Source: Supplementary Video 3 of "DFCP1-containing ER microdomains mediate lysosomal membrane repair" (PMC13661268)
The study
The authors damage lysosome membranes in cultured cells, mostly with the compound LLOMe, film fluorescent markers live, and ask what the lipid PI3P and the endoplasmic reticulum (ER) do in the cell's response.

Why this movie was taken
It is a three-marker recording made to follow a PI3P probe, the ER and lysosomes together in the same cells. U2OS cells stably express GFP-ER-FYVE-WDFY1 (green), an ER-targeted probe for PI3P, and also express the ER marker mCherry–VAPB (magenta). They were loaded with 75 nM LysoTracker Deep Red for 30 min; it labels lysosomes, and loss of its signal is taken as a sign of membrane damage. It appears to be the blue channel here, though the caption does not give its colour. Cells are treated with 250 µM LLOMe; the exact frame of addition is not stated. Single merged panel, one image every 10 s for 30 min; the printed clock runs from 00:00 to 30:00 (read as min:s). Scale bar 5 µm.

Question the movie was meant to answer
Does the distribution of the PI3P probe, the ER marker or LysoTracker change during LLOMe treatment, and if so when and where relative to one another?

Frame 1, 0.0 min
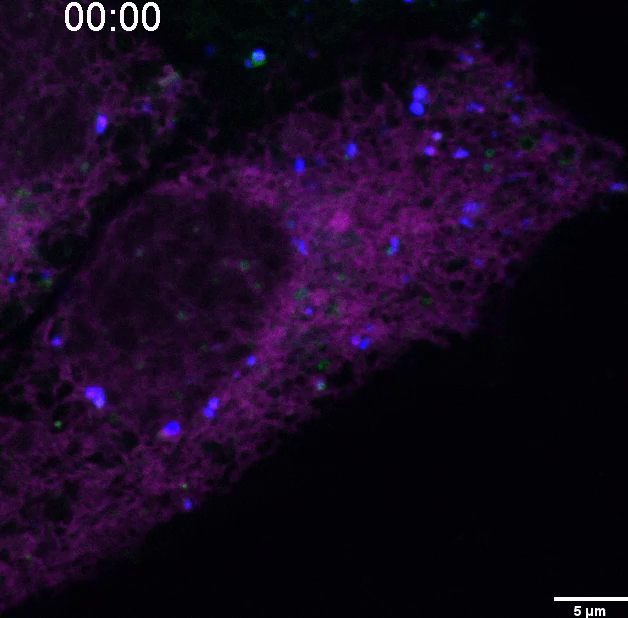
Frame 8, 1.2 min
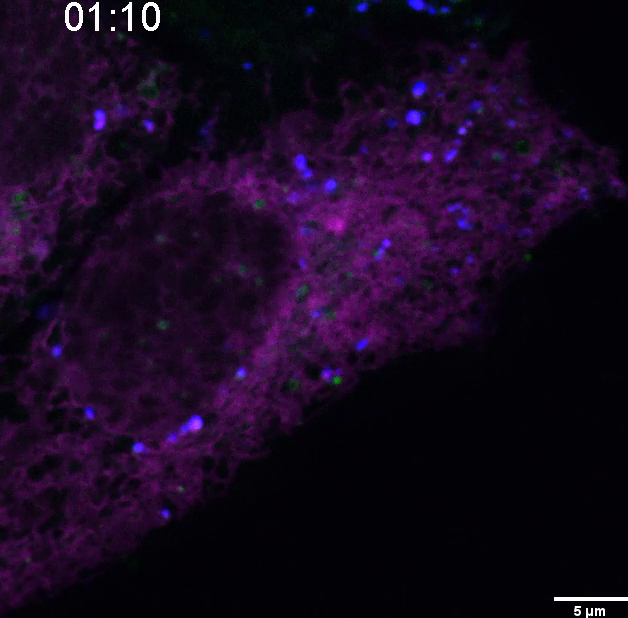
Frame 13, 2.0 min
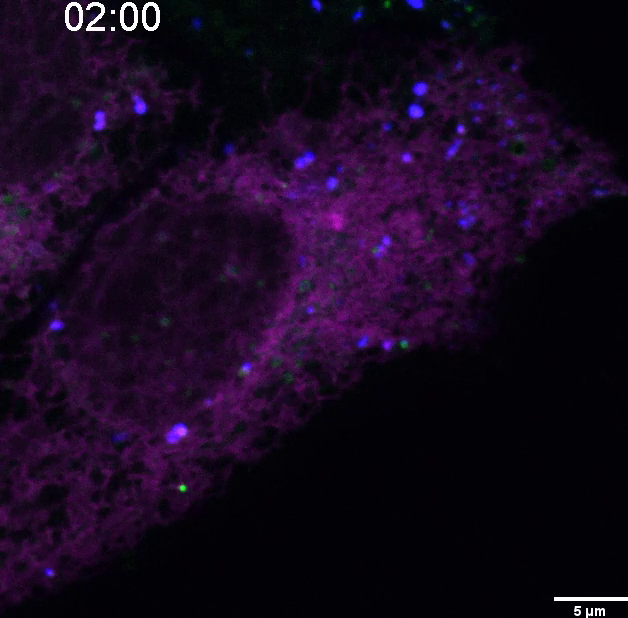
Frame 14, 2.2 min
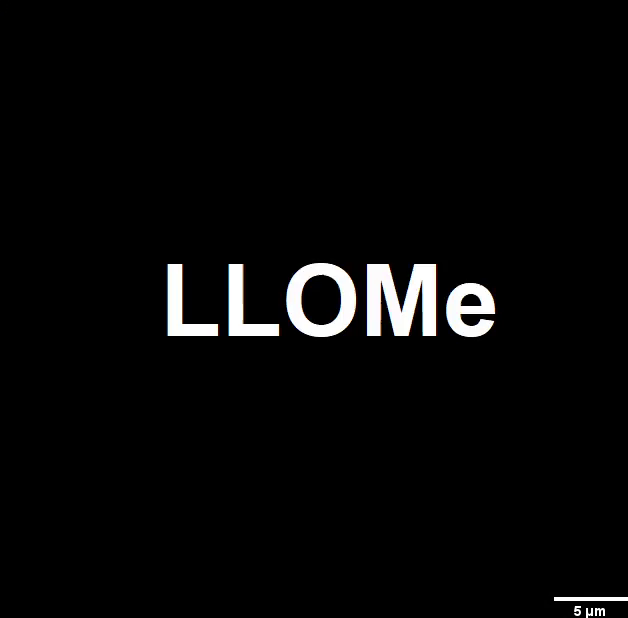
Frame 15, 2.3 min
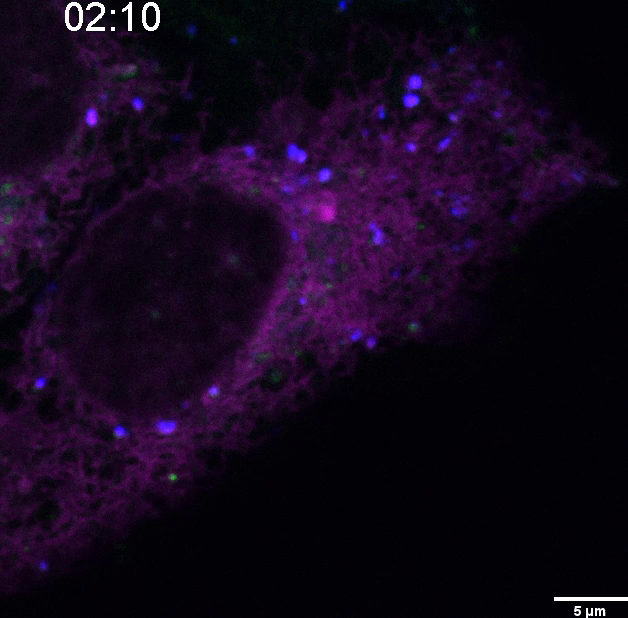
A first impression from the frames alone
Two touching lysosomes respond minutes apart, and the first to leak also gains GFP first. One member is already richer in mCherry just after the drug card. It is clearly mCherry-dominated by about 07:00–09:20, while its partner, about 1 µm away, stays LysoTracker-rich until about 10–12:40. Around 18:40–20:30 the member that leaked first also looks the paler and more GFP-rich, and both end GFP-weighted. The pair stays together through the cell contraction. Drug exposure, focus and bleaching are shared, so the delay must come from the organelles themselves (inference): cathepsin C content, membrane repair or age. It also suggests each lysosome runs the same ordered programme on its own clock, and that damage does not spread to a neighbour in contact.

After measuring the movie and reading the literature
Colour overload exaggerates a lysosome pair's delay
The 'pair' is really three organelles whose colour difference is exaggerated by an overloaded blue channel, and the first to lose dye was not the first to reach half of its own green rise, although one other neighbouring pair in the same cell did lose dye about four minutes apart.

Do lysosomes lying against each other leak together after LLOMe? The first reader picked a touching pair below the nucleus, said one leaked minutes before the other and gained the green PI3P probe first, and inferred that damage does not spread.

The last inference was not tested. It needs lags within pairs compared with lags between distant lysosomes, in more than one cell; I measured three neighbour comparisons in one cell.

The site is not a lasting pair. A large lysosome, L, sits against a small doublet, M1 and M2, and then moves about 2 um away. Another joins later, and M1 and M2 switch sides.

Colour misleads too. Magenta and LysoTracker share the blue channel, which saturates in L and M1. Video 4 is a crop of this movie with separated channels; at 790 s its merge shows no blue excess while the dye panel still reads 118. Pink does not mean empty of dye.

From unclipped pixels, M1 and M2 lose half their dye within about a minute of each other, near 8.5-9.5 min. That counts against the finding. L leads by perhaps 1-4 min, but only its noisy rim can be measured. The contrast in the doublet comes mainly from mCherry, which rises earlier in M1.

GFP half-rise comes in the order M2, M1, L, against the stated order in both comparisons. In the reader's favour, M1 is brighter in GFP than M2 in every measured frame after the first. L's signal drops out at times, and early GFP keeps a constant ratio to mCherry, so cross-talk is possible.

The general point survives in one of the three comparisons. A second pair, about 1 um apart and much less clipped, reaches half dye at about 7.3 and 11.5 min, and GFP follows in the same order with a shorter lag. That pair was tracked automatically without error bars. Video 4's neighbour agrees in four frames, but it belongs to the same cell.

Cause remains untested: enzyme load, size, repair and slow spread are all open. The mCherry and GFP gains fill the organelle, and mCherry is in L before the drug, so unquenching of lumenal probe could contribute (inference).

The source paper tracked 55 single lysosomes relative to their dye drop; the passages searched do not discuss neighbours. Its figures were unavailable and its two listed supplements were not opened. PMC11698090 already states that individual lysosomes in one cell respond to LLOMe with very variable kinetics. What remains new is one lag in one pair.

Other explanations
1) Clipping alone. For: the merge hides dye that is still present. Against: right member of the second pair and late M2 are almost unclipped. Explains most of the named site's contrast (about 85%) but about 15% likely to explain the second pair too (its left member is partly clipped before 6 min).
2) Changed identities. For: L leaves, M1/M2 switch, another joins. About 90% for the reader's single lasting pair. M1/M2 identity after the switch rests on brightness and size.
3) mCherry and GFP gains partly reflect probe already in the lumen unquenching as pH rises or far-red dye leaves. For: mCherry in L before the drug (frames 8-13), filled signal in Video 4, mCherry rising as dye falls. Against: SAR405 reduces the probe response per the paper. About 40% as contributor; untested.
4) GFP-mCherry cross-talk early on: constant ratio 0.3-0.4. About 25%; untested.
5) Focus. For: L's drops. Against: in the second pair's right member mCherry rises while dye falls. About 10% for that lag.
6) Slow spread to the neighbour: would also give a lag; not excluded, about 10%.

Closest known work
PMC11698090 (passages opened), nearest: individual lysosomes within one cell respond to LLOMe with 'very variable kinetics'. Same: lysosome-by-lysosome timing in LLOMe. Differs: pH probe, slower course, no neighbour lag in passages read; it notes alkalinising lysosomes appear to fuse with neighbours. Left as new: only one lag of about 4 min between two lysosomes about 1 um apart. PMC12871838 (passages opened): uneven damage between lysosomes and more ER contact with more damage, by cryo-tomography; no live timing in passages read. PMC13661268 (source, passages opened): single-lysosome tracking, no neighbour lag found. PMC3931630 (abstract only): acid quenching and tag release in lysosomes, bearing on rival 3.

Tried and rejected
Automatic tracking swapped members; replaced by positions assigned by hand from peak lists and images at 51 frames, not re-overlaid afterwards. The second pair was tracked automatically, without an overlay check or error bars. Plain blue-minus-red rejected as dye measure because of clipping. Sigmoid dye times for L and M1 unstable. Spot counts in Videos 7 and 19 do not test pairs. The three-lysosome cluster was viewed but its lags were not measured.

